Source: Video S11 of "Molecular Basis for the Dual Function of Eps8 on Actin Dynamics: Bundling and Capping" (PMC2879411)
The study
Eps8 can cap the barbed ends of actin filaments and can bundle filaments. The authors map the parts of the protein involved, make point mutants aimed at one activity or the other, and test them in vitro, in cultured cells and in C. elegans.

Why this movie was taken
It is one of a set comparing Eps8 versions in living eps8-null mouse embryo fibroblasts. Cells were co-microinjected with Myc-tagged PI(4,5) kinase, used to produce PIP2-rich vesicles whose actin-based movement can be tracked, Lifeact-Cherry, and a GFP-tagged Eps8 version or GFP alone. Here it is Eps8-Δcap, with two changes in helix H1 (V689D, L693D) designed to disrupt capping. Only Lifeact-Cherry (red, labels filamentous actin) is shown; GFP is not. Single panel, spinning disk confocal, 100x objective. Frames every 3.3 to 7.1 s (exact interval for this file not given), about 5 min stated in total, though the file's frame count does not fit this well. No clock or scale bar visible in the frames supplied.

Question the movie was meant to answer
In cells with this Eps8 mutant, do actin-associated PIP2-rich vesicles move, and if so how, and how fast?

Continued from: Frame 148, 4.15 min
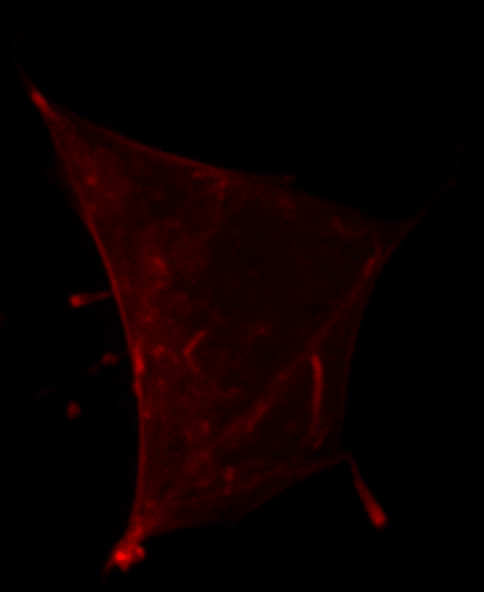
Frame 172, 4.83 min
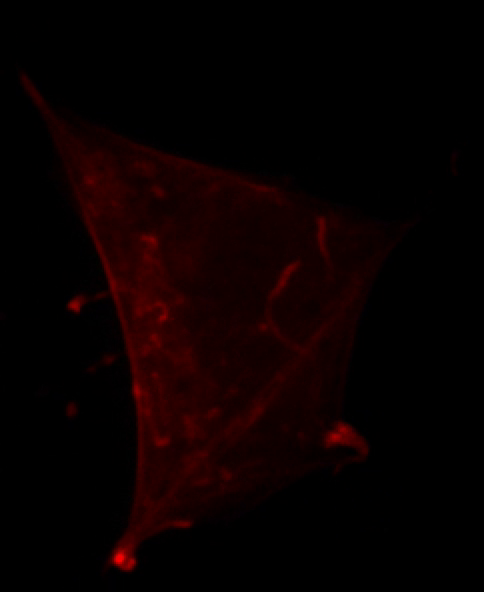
The vesicles keep being propelled, and the dense-headed comet now crosses the long diagonal actin cable. Its head veers inward on reaching the cable, passes it, then arcs toward the upper edge, leaving a kink at the crossing. The cable probably deflected it without blocking it, unless they lie at different depths.

The protrusion no longer clearly lengthens. It whips round its base, flipping inward across the cell, swinging out again, then folding back. In one image it appears as a fan of parallel streaks meeting at the base and in the next ones as a single rod, so it probably swung during the exposure rather than splaying apart. Such large, fast reversals favour a stiff, actin-filled tube moved passively on a flexible base, perhaps by fluid, over either tension aligning it or steady propulsion.

The comet that had turned at the side edge near the upper corner follows the strands there away from the corner, hooks round and drives toward the upper edge. Along the opposite edge, a dense spot elongates into a comet, runs down the border and hooks inward, while another leaves the lower corner's cluster. The doubled-back central comet fades, so net disassembly probably wins there, though it may have left focus. Motility and turnover therefore persist throughout without Eps8 capping.

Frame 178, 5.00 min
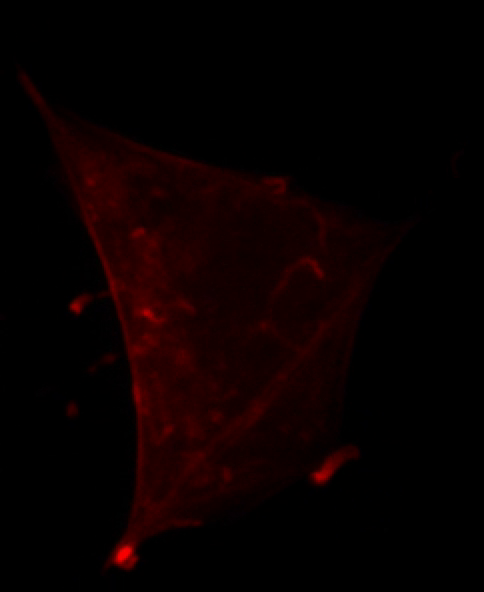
The vesicles keep being propelled, and the dense-headed comet that crossed the cable now turns back before reaching the upper edge. Its head arches over and drives inward while its tail fades in place. With no border in its way, lopsided pushing probably explains the turn. Apart from the general loss of Lifeact signal its head keeps its density through the turn, so assembly there seems to continue.

At the upper edge, one comet pushes a small point outward past the border, then hooks back, so the membrane yields before the vesicle is deflected. The comet nearby reaches this edge and bends along it, but dims as disassembly gains. Another lengthens along the lower edge, also dimming. In the cytoplasm near the side edge, a small curl becomes denser and opens, perhaps as assembly shifts to one side.

The protrusion unfolds and swings to lie beside the lower edge in a single image step, then barely moves, which still fits a passively pivoting tube better than propulsion.

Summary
In this eps8-null fibroblast carrying Eps8-Δcap, F-actin comets travel dense head first, which fits actin assembly pushing PIP2-rich vesicles, although the vesicles are unlabelled. New filaments probably assemble at the vesicle while older ones disassemble behind: bends stay in place and fade as heads move on (0.08 to 0.51 min). The cell border deflects many comets without trapping them (0.17 to 1.53 min). Others turn sharply, loop or reverse far from any edge, probably because assembly is uneven around the vesicle (0.68, 1.69 to 2.46 min). One comet can be followed, with little doubt, from 0.00 to 3.22 min: up the side edge, into the upper corner and out again, down the same edge, along the lower edge and through a U-turn. A dense lower-corner mass advances, then separates into comets (1.53 to 2.97 min). One pushes beyond the cell's corner and keeps lengthening until about 4.2 min, while its shaft swings about its base. Lifeact signal in the cytoplasm falls by nearly half over the movie, probably mainly by bleaching. Even allowing for that, long comets become fewer (about 18 to 8), but some still travel at 5.00 min.

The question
The movie answers the question partly. It clearly shows that actin comets move in a cell with Eps8-Δcap: compare 0.00, 0.08 and 0.68 min, where the long diagonal comet travels inward, then 1.27 min, where it turns at the side edge. Movement is head first, in many directions, with curves, loops and border deflection, and it continues to 5.00 min. The file holds 60 distinct images, so about 5 s each over 5 min. The faster heads cover about one thirtieth of the cell's long axis per image, and one at 3.3 to 4.4 min is as fast as one in the first minute. A slow central comet moves about a quarter as fast, then stalls. Without a scale bar these cannot be given as absolute speeds. Companion movies, one cell each, also show moving comets with GFP alone, wild-type Eps8 and the other mutants. Eps8 capping is therefore not required here, but one cell per condition cannot show whether losing it changes speed or tail shape.

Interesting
First, comets loop and hook away from borders, one turning repeatedly in the same sense (1.95 to 2.20 min). Assembly may become lopsided on the vesicle; I am moderately confident. Imaging labelled vesicles with Arp2/3 in 3D, and comparing track curvature across Eps8 versions, would test this.

Second, the border usually deflects comets but sometimes bulges or gives way (2.71 to 3.47 min). Propulsive force may be close to what membrane and cortex resist. I am confident of the shape changes, less so of the mechanism. A membrane marker with altered membrane tension or myosin activity would test it. The swinging shaft may be an actin-filled tube that first lengthens by assembly and then pivots passively; a similar swinging rod in the companion movie of the double mutant, and outward-poking comets with wild-type Eps8, suggest it is not special to Δcap. The same marker would show whether membrane encloses it.

Third, a diagonal actin cable sharpens along the line the first long comets had taken: it is about 1.5 times brighter than its surroundings at 1.27 min and about 1.9 times from 3.1 min, while the cell's outline shrinks by roughly 8%. The cell may be rebuilding contractile support, perhaps from actin the comets left behind; confidence is low because focus could change. Z-stacks with myosin II and adhesion markers, plus laser cutting, would test this.

